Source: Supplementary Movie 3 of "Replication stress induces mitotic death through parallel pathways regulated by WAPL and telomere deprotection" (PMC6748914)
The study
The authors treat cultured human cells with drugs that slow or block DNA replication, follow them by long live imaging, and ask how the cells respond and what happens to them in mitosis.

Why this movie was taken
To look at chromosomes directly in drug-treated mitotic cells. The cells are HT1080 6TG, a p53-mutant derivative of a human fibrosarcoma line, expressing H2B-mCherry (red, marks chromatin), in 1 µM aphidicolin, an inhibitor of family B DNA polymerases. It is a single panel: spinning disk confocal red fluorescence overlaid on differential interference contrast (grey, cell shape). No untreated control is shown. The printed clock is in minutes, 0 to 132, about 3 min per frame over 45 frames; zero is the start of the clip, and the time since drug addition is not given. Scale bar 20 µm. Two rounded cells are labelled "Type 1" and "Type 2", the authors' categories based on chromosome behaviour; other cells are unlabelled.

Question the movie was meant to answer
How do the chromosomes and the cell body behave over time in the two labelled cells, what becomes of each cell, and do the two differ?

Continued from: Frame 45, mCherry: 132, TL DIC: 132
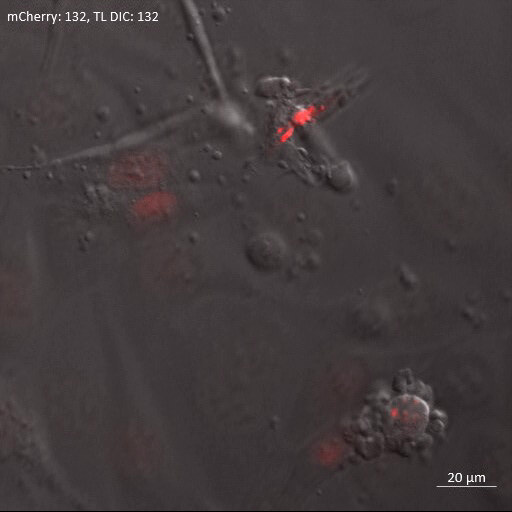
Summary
Mitosis relies on fully copied, paired sister chromatids held together until every kinetochore is properly attached. Aphidicolin probably sent these cells into mitosis with incompletely copied DNA, although the movie does not show replication.

All three rounded cells were already in mitosis at 0 minutes, and none formed two sister masses or a furrow. The Type 2 cell held a plate until 27 minutes, blebbed by 33 and had fragmented by about 75. The Type 1 cell kept an unstable, pronged band until about 75 minutes. Its chromosomes then scattered between 78 and 87 minutes, blebs appeared at 90 and the body collapsed by 93. Its chromatin was then squeezed into a rod about 17 µm long and stretched into clumps. The third cell showed a short, dim band from about 21 to 36 minutes, which opened into separate clumps by 45. It stayed round past 108 minutes with scattered chromosomes, then shrank and blebbed from 111.

Shrinkage, vigorous blebbing and condensed chromatin fit apoptosis during mitosis, probably driven by actomyosin contraction, while flat neighbours showed no such collapse. In the authors' companion movie of BAX- and BAK-deficient cells in the same drug, several mitotic cells ended with multilobed nuclei, which supports mitochondrial apoptosis as the usual route to death.

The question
The movie answers this partly. Both labelled cells failed to divide and probably died in mitosis. They differed in what came first: Type 2 began blebbing with its plate largely together (0–33 minutes), whereas Type 1 lost its band and scattered its chromosomes while still smooth and round (78–87), then blebbed (90–93). That order is clear in these two cells, but whether it matches the authors' definitions is my inference.

Cause is not shown. This movie has no control, caspase marker or replication marker, mitotic entry was not recorded, and one cell per type cannot establish a rule. In the companion solvent-control movie, a cell I followed rounded and divided within about an hour, so the delays here look abnormal. Tracking of the Type 2 remnant after about 75 minutes is uncertain: a moving, elongated body among its debris, with a compact H2B spot, may have been a separate living cell.

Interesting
1. Chromosome scattering preceded blebbing in the Type 1 cell by about 10 minutes. This could mean cohesion fatigue, unreplicated chromosomes pulled apart, or early caspase damage to cohesin, whose RAD21 subunit is cut in some stressed B-cell lines (PMC5595345). Scattering after long metaphase is known in other human cells (PMC3149067), and Wapl depletion delays it (PMC3492190). I am confident of the order but not of the cause. Kinetochore and caspase reporters, with Wapl depletion or caspase inhibition, could separate these.

2. The unlabelled third cell also lost a band and died with scattered chromosomes, but it survived for more than an hour after the band opened, against about 10 minutes in Type 1. Scattering may therefore not trigger death directly, and time spent in mitosis may matter more. Confidence is moderate, because the band was dim and short and the thin section hides much of its chromatin. Volumetric imaging from mitotic entry, in many cells and controls, would test this.

3. The Type 1 cell's chromatin stayed largely connected while its core was squeezed, and most blebs carried no obvious H2B. Apoptotic compaction may glue chromosomes together, or unreplicated or tangled DNA may link them. Confidence is low for either cause. Volumetric imaging with a DNA dye, comparing aphidicolin with another mitotic-death stimulus, could help.

